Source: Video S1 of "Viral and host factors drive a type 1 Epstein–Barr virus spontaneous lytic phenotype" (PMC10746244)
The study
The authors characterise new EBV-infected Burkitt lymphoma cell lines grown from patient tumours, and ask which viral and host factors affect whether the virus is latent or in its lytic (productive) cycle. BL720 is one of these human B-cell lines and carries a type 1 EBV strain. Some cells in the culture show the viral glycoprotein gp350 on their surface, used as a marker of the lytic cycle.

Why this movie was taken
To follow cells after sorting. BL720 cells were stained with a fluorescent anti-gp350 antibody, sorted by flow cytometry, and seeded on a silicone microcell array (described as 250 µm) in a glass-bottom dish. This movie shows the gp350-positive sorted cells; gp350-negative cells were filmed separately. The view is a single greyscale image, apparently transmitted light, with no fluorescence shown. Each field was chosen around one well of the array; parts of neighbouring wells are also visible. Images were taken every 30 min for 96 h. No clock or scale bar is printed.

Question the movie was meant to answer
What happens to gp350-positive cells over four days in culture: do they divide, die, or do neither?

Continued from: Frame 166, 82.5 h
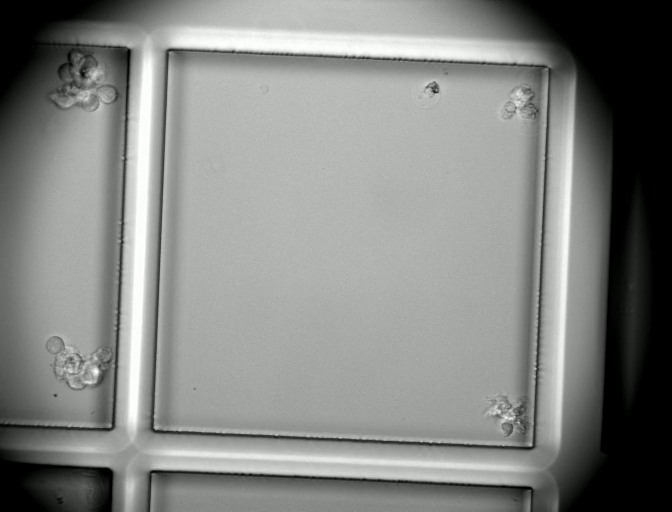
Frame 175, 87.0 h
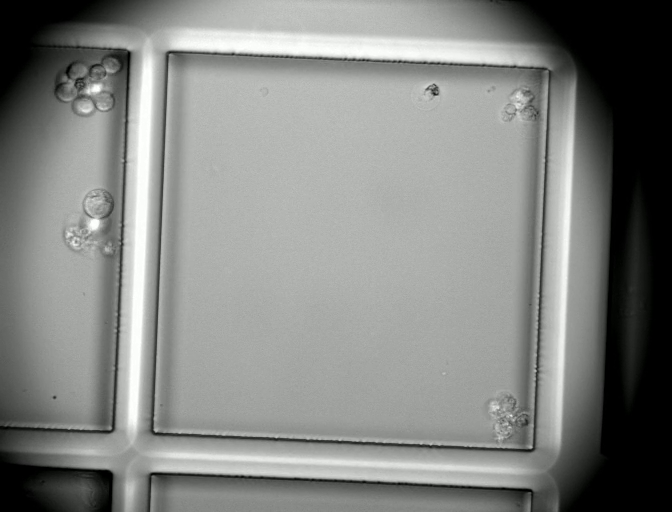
The gp350-positive cells of the left well's lower group are still strongly motile. The group loosened by 85.0 h and had split in two by 85.5 h. It then strung out and travelled about six diameters up the well by 87.0 h, taking granular remnants along. Its leading cell is now a smooth, granular sphere, about one and a half times as wide as cells in the upper group. A similar large body was already in the group at 83.0 h, so this is probably not sudden swelling. It could be a cell preparing to divide, one that failed to divide, or one losing volume control: broad rounding here has preceded both division and death.

The upper group splayed out at 85.5 h, then rounded into six clear cells around the dark core, with a bright, out-of-focus body perhaps a seventh. That is no firm gain since 73.0 h.

The lower-right cluster repeatedly rearranged and lost its spikes, favouring reversible protrusion over fragmentation. The upper-right sister remains inert, supporting its death; the upper corpse is unchanged.

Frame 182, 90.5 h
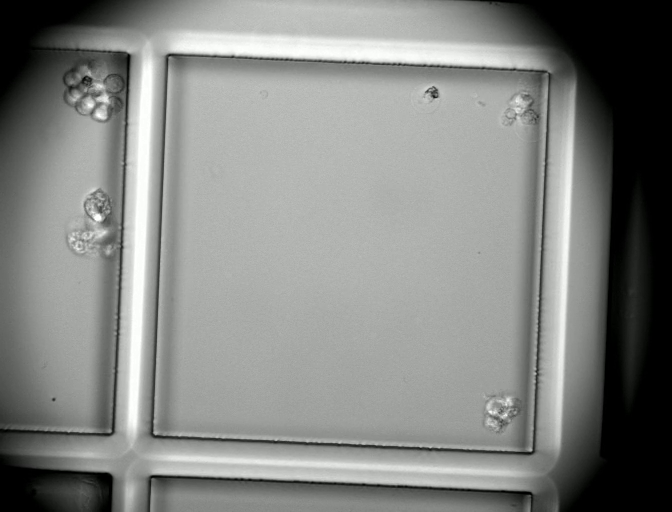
The large gp350-positive cell leading the left well's lower group has probably died, which answers whether its broad rounding meant division. Its smooth interior turned coarsely granular within 30 min, by 87.5 h. It then shrank to an angular, dense body by 89.0 h and stayed so, without producing daughters. Failing membrane and volume control, with the cytoplasm condensing, would explain this; lytic infection is a possible cause, but nothing here reports it. The whole group, which had just run up the well, had already halted by 87.0 h and has not moved since. The leader may have been its motor and failed first in motility, or the other members may have been dead or inactive already.

The upper group stays vigorous. One member repeatedly stretches out on a neck, at 88.0 and 90.0 h, and about eight rounded bodies surround the dark core at 90.5 h, one of them granular and perhaps failing, against five cells at the start. Some division is likely, though overlap hides any split and cells can move between groups.

The lower-right cluster opened, moved away from the wall by 89.0 h, then contracted, so living cells remain there. The two daughters near the upper-right corner and the upper corpse are unchanged.

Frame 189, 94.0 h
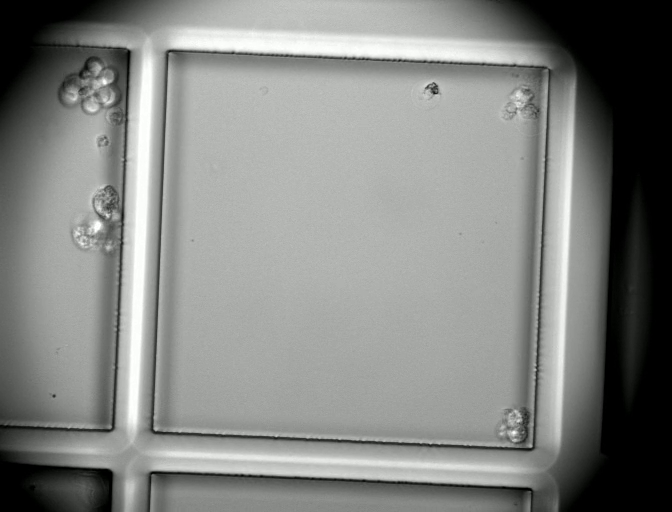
The gp350-positive cells in the left well's upper group are still motile, but the group has probably lost two members to separate deaths. A smooth, round cell lay apart below it at 91.0 h and became angular by 91.5-92.0 h. At the same time a different cell at the group's lower edge turned coarsely granular, with a pale margin at 91.5 h, and by 92.0 h a condensed body lay there. By 92.5 h each of two small bodies had a dense core and a pale sac, as in the earlier ballooning deaths; at 94.0 h they are small, granular and unequal, one beside the wall and one farther down. The remaining six or seven rounded cells kept rearranging; with the losses, the eight counted at 90.5 h show no further gain, and earlier division stays likely but unresolved.

The lower group has not resumed travel. Its former leader remains dense and granular, which supports its death.

The lower-right cluster splayed open at 91.0 h, then contracted and moved into the corner by 94.0 h, so at least one living cell still drives it. The two daughters near the upper-right corner and the upper corpse are unchanged.

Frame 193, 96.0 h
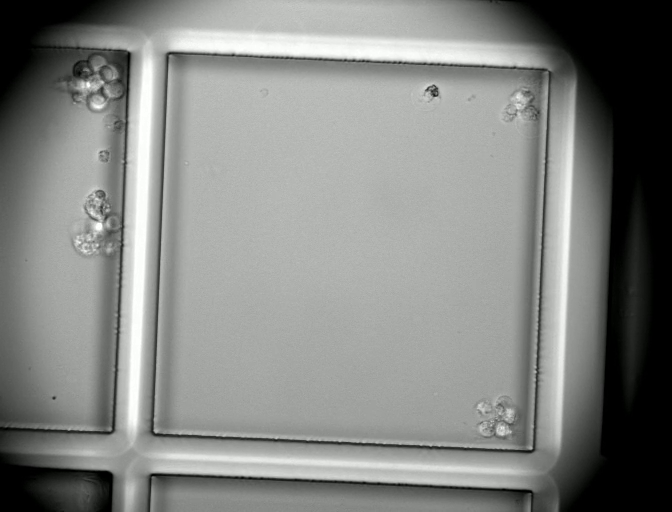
After four days, the gp350-positive cells still have mixed fates. In the left well, the upper group remains motile: one member stretched toward the top wall at 94.5 h, six or seven rounded cells regrouped by 95.5 h, and another process reaches out at 96.0 h. One member there is now dark and ragged, perhaps condensing. The two small detached bodies never re-spread, and the one by the wall keeps a faint rim, supporting death.

The lower group's former leader stays dense, with a smooth sphere beside it from 94.5 h. This is probably a bleb or a surviving cell exposed from behind, not a daughter. The lower-right cluster splayed, elongated, then contracted into a rosette clear of the corner, so at least one cell there still has working actomyosin. The two daughters near the upper-right corner and the upper corpse are unchanged.

Surface gp350 therefore did not predict one outcome: several cells died, most of them within the first nine hours, one divided before both its daughters died, and others survived, probably with some further division. Their lytic state remains unmeasured.

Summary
BL720 cells are MYC-driven Burkitt lymphoma B cells in which EBV is usually latent. From other work, the lytic programme makes gp350 late and tends to arrest and eventually kill the host cell, although some cells abort it (PMC11563402). These sorted gp350-positive cells were not uniformly arrested. Many crawled quickly and clustered within the first 4 h, so their actomyosin and adhesion machinery still worked. Deaths also came early: a cell by the right wall failed from 0.5 h, two in the lower-right cluster by 3.0-3.5 h, the upper cell ballooned and condensed at 4-6 h, and two of a trio in the left well followed by 8.5 h. One migrating cell met the right-wall remnant at 5 h, later dragged it, rounded at 28-29 h and divided by 29.5 h. Both daughters crawled for many hours, then failed together at 50-55 h. In the left well, the upper group went from about five cells at the start to about eight at 90.5 h, then lost two. The lower group ran up the well, halted by 87.0 h, and its large leader died at 87.5-89 h. The lower-right cluster kept changing shape until 96 h.

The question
The movie answers this partly: gp350-positive cells did all three. Death is clearest in the upper cell (4-6 h, unchanged corpse to 96 h), the two left-well cells (5.5-8.5 h), both daughters near the upper-right corner (50-55 h) and the lower group's leader (87.5-89 h). Division is resolved once (29.0-29.5 h). It is likely but unresolved in the left well's upper group: the gain over the starting count is modest, part of that well is out of view, and a cell was seen crossing between groups at 79.5-82.5 h. The lower-right cluster kept a motile cell with no provable division. Few cells, overlap, and no gp350 or viability signal during filming prevent rates. In the gp350-negative field (Video S6), cells also crawled, clustered and became more numerous by about 72 h, and many ended as rimmed corpses by 96 h, so one field of each shows no clear effect of gp350 status.

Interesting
1. Living cells drag and collect corpses (9-14 h, 22.5-41.5 h, 77.5 h), and smooth cells ring a dark core from 73 h. Adhesion, perhaps through LFA-1/ICAM-1, could keep virus-laden remnants against possible new hosts. I am fairly sure of the towing, but transfer is a guess. Blocking antibodies, with labelled virus and a death dye, would test both.

2. The two sisters died within a few hours of each other, about 21-25 h after they formed. They may have inherited the same lytic state or damage from their mother, or shared a local insult while touching the same corpse. My confidence in the synchrony is good, but in the cause low, from one pair. A live Zta or gp350 reporter with a nuclear marker would follow lineage and lytic state together.

3. Many deaths shared one form: the membrane balloons into a faint sphere around a shrinking core, unlike the sharp blebs of one cell at 3.5 h. This suggests membrane failure rather than classical apoptosis, with moderate confidence. Similar rimmed corpses in the gp350-negative field mean that it need not be lytic. Propidium iodide, a caspase reporter and caspase inhibitors would separate these, and a DNA dye would identify mitosis.

